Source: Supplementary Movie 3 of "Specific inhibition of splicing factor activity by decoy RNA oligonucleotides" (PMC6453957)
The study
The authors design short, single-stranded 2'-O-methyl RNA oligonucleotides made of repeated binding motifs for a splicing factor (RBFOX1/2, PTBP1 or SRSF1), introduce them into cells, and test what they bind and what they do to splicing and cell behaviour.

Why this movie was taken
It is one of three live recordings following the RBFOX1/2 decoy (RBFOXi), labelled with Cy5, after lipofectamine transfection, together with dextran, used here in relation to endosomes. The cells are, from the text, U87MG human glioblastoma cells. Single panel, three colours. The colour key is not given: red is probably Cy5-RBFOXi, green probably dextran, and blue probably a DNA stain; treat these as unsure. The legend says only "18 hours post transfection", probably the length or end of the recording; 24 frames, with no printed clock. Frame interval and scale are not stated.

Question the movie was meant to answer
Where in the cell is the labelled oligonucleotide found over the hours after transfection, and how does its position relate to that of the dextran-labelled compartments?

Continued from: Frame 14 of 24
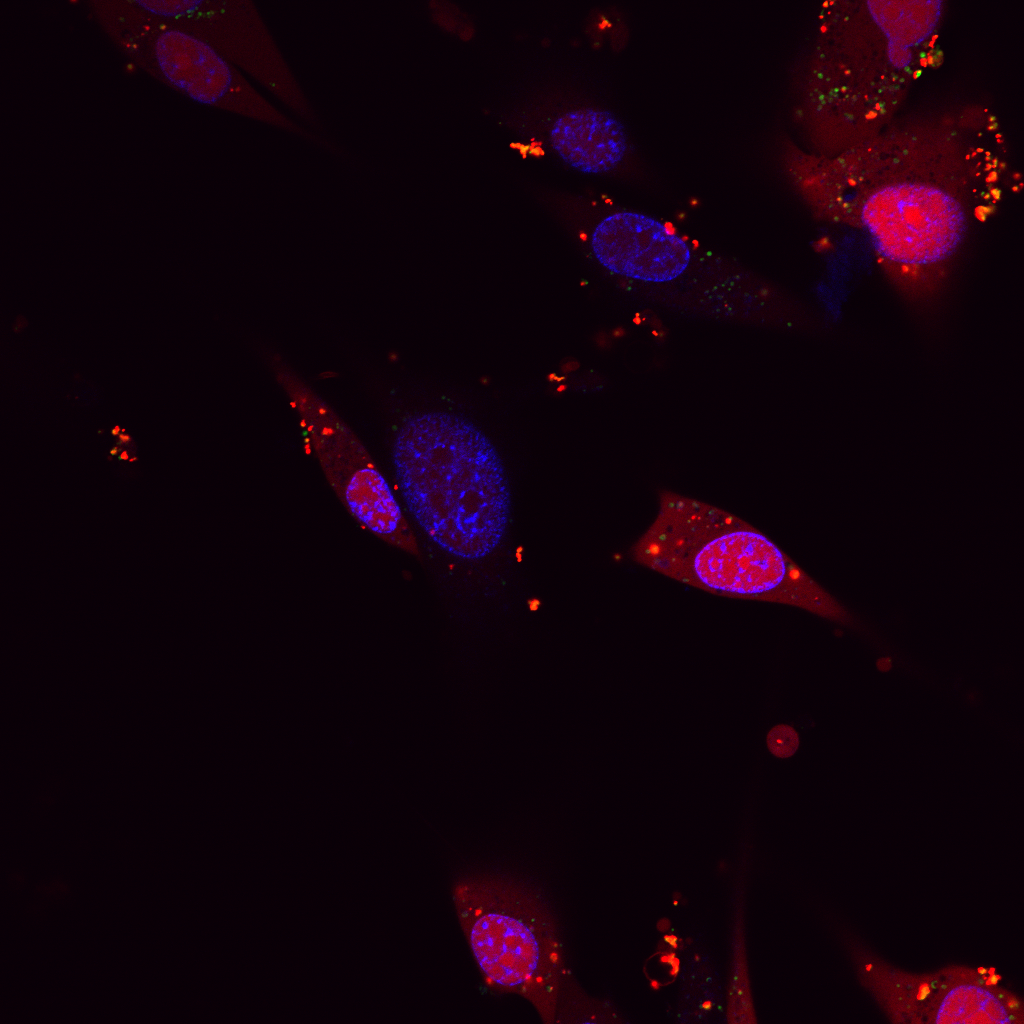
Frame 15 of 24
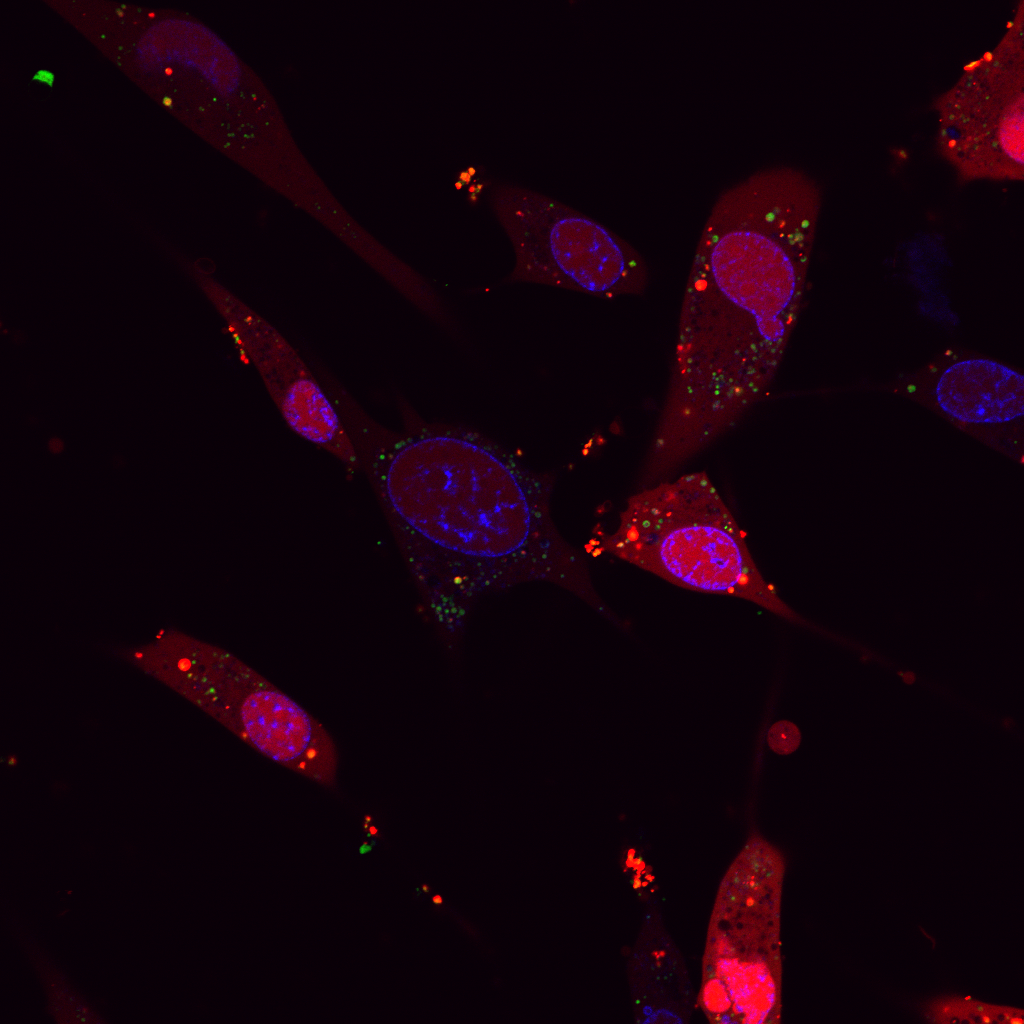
Time has probably been skipped before this frame: the cells overlap their previous positions far less than after any other step, and several have moved much farther than usual. Events in between are unseen, and identities across the jump are uncertain.

The budded nucleus has kept its shape as its cell comes fully into view, so the bud is no brief squeeze. DNA stain rims both lobes and their Cy5 levels are similar, suggesting a continuous interior. Cy5 still exceeds the cytoplasm, so the envelope shows no obvious leak, and dextran remains in round vesicles and small puncta. A thin thread runs to a poorly loaded neighbour, perhaps the poorly loaded cell from near the top, whose nuclear dose it matches.

A loaded cell has probably migrated up from the lower edge, with clumps lying along its likely route, and its nucleus keeps its dose.

The cell with the biggest nucleus shows many dextran puncta and slightly more Cy5. Its nuclear rim is sharper and its Cy5 has only returned to its level several frames ago, so refocusing explains the gain better than slow release. Another cell entering below has a very bright, irregular nucleus and a vacuolated cytoplasm, perhaps stress accompanying heavy delivery, though the cause is unclear.

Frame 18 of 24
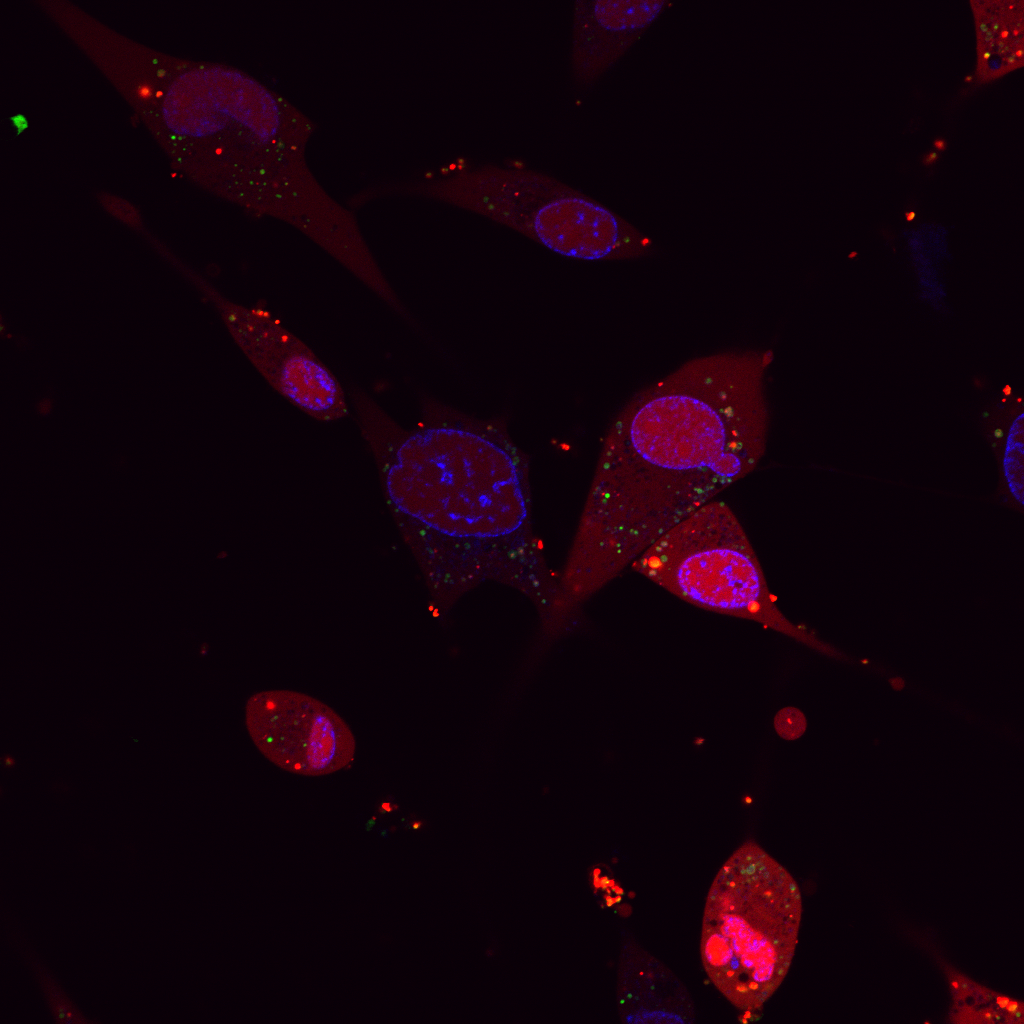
The loaded cell at lower left pulls in both ends and rounds up over two frames, keeping its decoy through the shape change. Its nucleus now appears as a narrow profile against one side, still Cy5-rich between chromatin. The optical section may simply catch less of a nucleus lifted by rounding. This could precede mitosis or reflect detachment or stress; no condensed chromosomes or fragmentation are visible.

The budded cell crawls down against another loaded cell. Its nucleus turns with the bud intact and Cy5-filled, supporting a stable deformation rather than a rupturing one. Its thread to the poorly loaded neighbour stretches and fades as they separate, without that nucleus gaining Cy5.

The vacuolated cell rounds too; its nucleus is now clearly multilobed, with bright Cy5 in every lobe, perhaps from failed division or damage. The biggest nucleus also deforms: its outline, nearly smooth before, develops deepening infoldings, as if its envelope is slackening or being pulled by the cytoskeleton. Its Cy5 level does not change, so this infolding neither admits nor releases visible decoy. Dextran stays punctate across the cells.

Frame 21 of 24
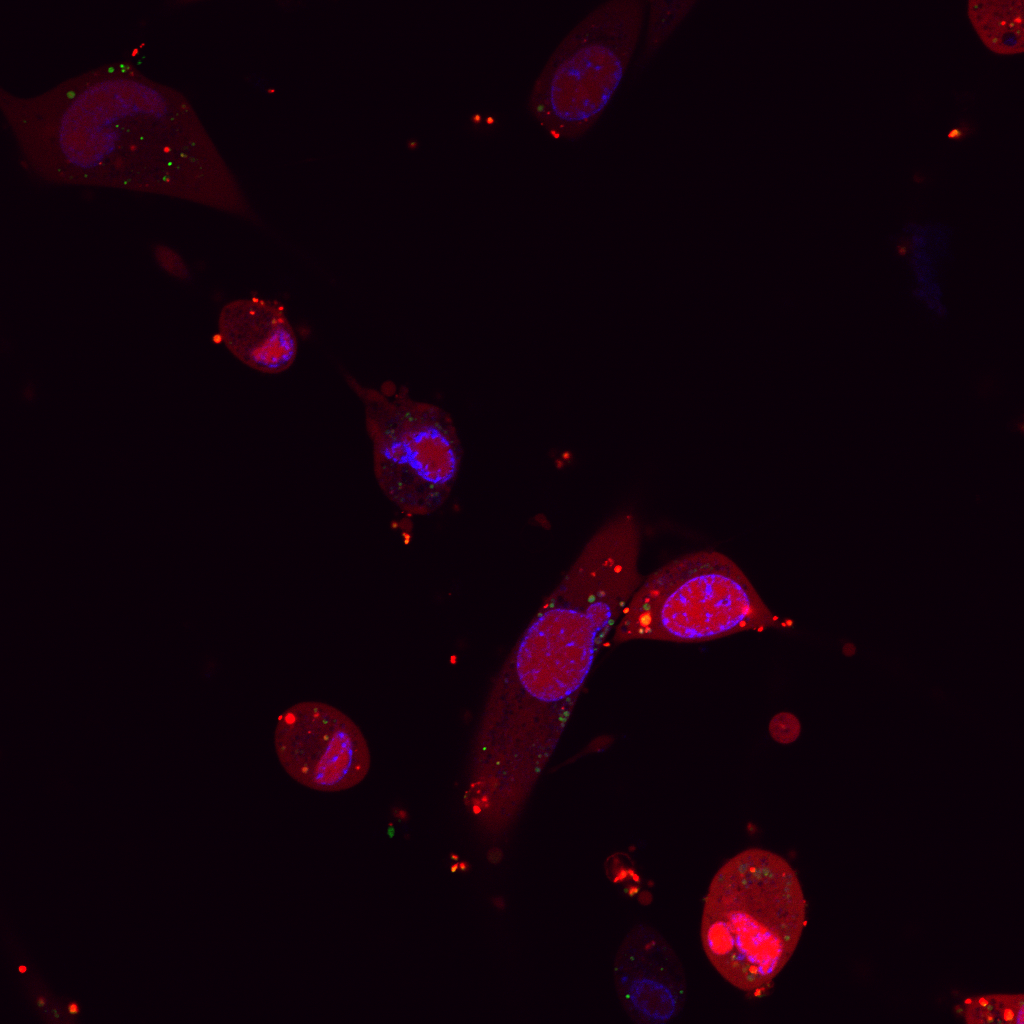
The cell with the biggest nucleus abruptly contracts. Within one frame its nucleus shrinks and wrinkles and blebs surround the cell; over the next two, its chromatin gathers into coarse clumps around a Cy5-containing region. The concentrated Cy5 probably reflects lost volume as much as new delivery. Early death or severe detachment seems likelier than mitosis, since no ordered chromosomes appear, but its dextran is still punctate. As this cell held little decoy, heavy nuclear loading cannot be the sole cause.

The small loaded cell also pulls in its long tail and rounds, keeping its nuclear Cy5. A faintly Cy5-filled piece remains where the tail lay, strengthening the idea that some hazy objects are cell fragments. I should weaken mitosis for the rounded lower-left cell, which stays round without condensing chromosomes.

The budded cell crawls on with both lobes intact and Cy5-filled. Rounding now affects heavily and lightly loaded cells, suggesting a shared stress, perhaps from transfection, dextran or imaging.

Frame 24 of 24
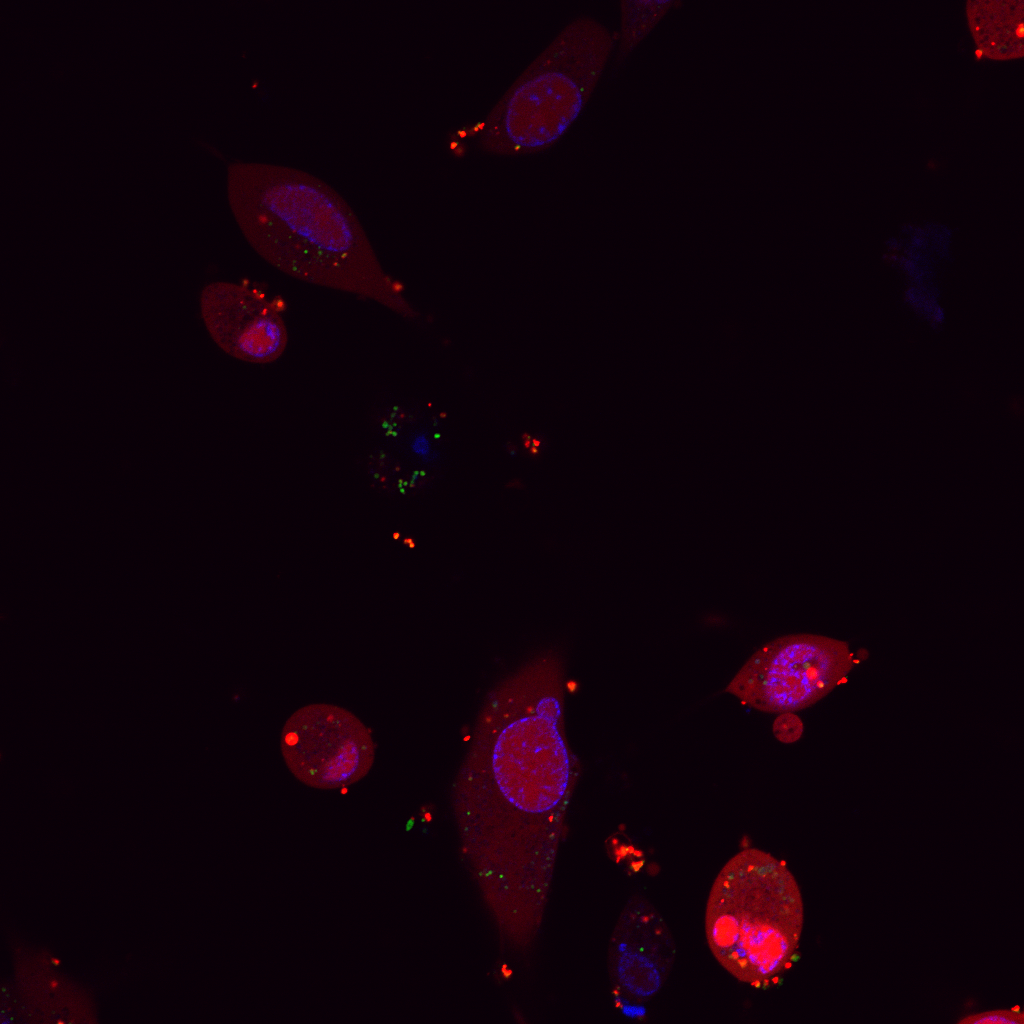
The contracted cell dies by losing its membrane barrier, exposing two differently held pools. Between two consecutive frames its diffuse Cy5 falls to background in cytoplasm and nucleus, while dextran puncta persist with a few Cy5 spots, and a small compact DNA remnant shows clearly one frame later. The diffuse decoy was probably soluble, or on molecules that escaped too, whereas dextran stayed in vesicles that outlast the rupture. The dextran even brightens several-fold while clumps just outside do not, either because the collapsed remains settle into the focal plane or because the vesicles lose an acidity that quenches some dextran dyes. This favours lysis over detachment and settles my earlier doubt about death. Because most DNA signal goes too, it cannot show how tightly decoy was bound in the nucleus.

The budded and loaded cells separate, their connecting thread stretching and then disappearing, and both nuclei keep Cy5. The loaded nucleus ends with coarser chromatin and less Cy5 around one bright patch, perhaps a different optical level, perhaps early stress. The other rounded cells remain intact and loaded.

By the end, surviving cells hold decoy mainly as a diffuse, often nuclear-enriched pool plus trapped or surface clumps, while dextran remains vesicular.

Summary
These glioblastoma cells probably endocytose lipofectamine-decoy complexes; some Cy5-RBFOXi escapes into the cytosol and enters nuclei, presumably through pores. Times are frame numbers: the frame interval is unknown, and the cells jump so far between frames 14 and 15 that recording was probably interrupted there. By frame 1, Cy5 is already diffuse in many cells and strong in some nuclei, so the first escape was missed. Through frames 3–11 the cells spread and migrate, and loaded nuclei keep Cy5 above their cytoplasm, often with brighter DNA-poor bodies. Neighbours hold very different doses, even while touching or linked by threads. Complexes gather at cell margins without predictably loading nuclei, which suggests that release limits delivery. Dextran stays mainly in vesicles. By frame 15 a cell with a budded nucleus holds Cy5 in both lobes, and still does at frame 24. From about frame 17 several cells round up. The biggest nucleus infolds by frame 18, its cell contracts at frame 19 and lyses at frame 23, losing its diffuse Cy5 while dextran puncta remain and brighten.

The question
Partly answered. Cy5-RBFOXi occupies three places: a diffuse cytoplasmic pool, nuclei (enriched in heavily loaded cells, frames 1, 6, 11 and 15), and bright clumps inside cells, on their margins or outside them. Dextran remains punctate through frame 24, so the diffuse and nuclear decoy lies outside dextran compartments. No cell fills with dextran, although a companion recording (Supplementary Movie 1) has cells with obvious diffuse dextran, so a large leak would have been seen; a small one could fall below the display floor, and dextran puncta become fewer over time. In frame 1 well over half of Cy5 clumps carry some dextran, but apparently extracellular ones do so nearly as often, and only about one dextran punctum in six carries Cy5, so overlap does not prove shared endosomes. The movie does not show the escape event, whether decoy trapped early is released later, target binding, or whether Cy5 is still on intact oligonucleotide. Focus changes, cells entering and leaving, the jump at frame 15 and the inferred colour key limit conclusions about dose over time.

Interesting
First, Cy5 concentrates in DNA-poor nuclear bodies (frames 1, 3, 6 and 11). These could be nucleoli or other RNA-protein bodies where decoy binds, or simply spaces free of chromatin. In other cells, transfected 2'-O-methyl phosphorothioate oligonucleotides form nuclear inclusions with paraspeckle proteins, whereas phosphodiester versions do not [PMC9019733]; the decoy's backbone is not stated here. Location: fairly sure; identity: unsure. Test with nucleolar, paraspeckle and RBFOX markers, a scrambled oligonucleotide, and FRAP.

Second, neighbours bearing similar clumps carry very different nuclear doses (frames 6 and 11). Release probably differs between cells, although earlier uptake or inheritance through division could contribute. The first loaded nucleus loses about a quarter of its Cy5 between frames 6 and 23; a detached Cy5-filled fragment did not fade over frames 12–23, so bleaching alone is an unlikely cause, but export, breakdown and focus are not separated. Difference: sure; cause: unsure. Test with lineage tracking from transfection, galectin reporters of endosome damage, as used for siRNA escape [PMC7156650], and nuclear-envelope markers to check for entry at mitosis.

Third, lysis of a lightly loaded cell at frame 23 removes its diffuse Cy5 but leaves dextran puncta, suggesting a soluble or co-released decoy pool. Loss: confident; binding state: unsure. Test with controlled digitonin permeabilisation. Because rounding affects both heavily and lightly loaded cells, untransfected, lipid-only and unimaged controls with a viability dye should separate stress from decoy effects.

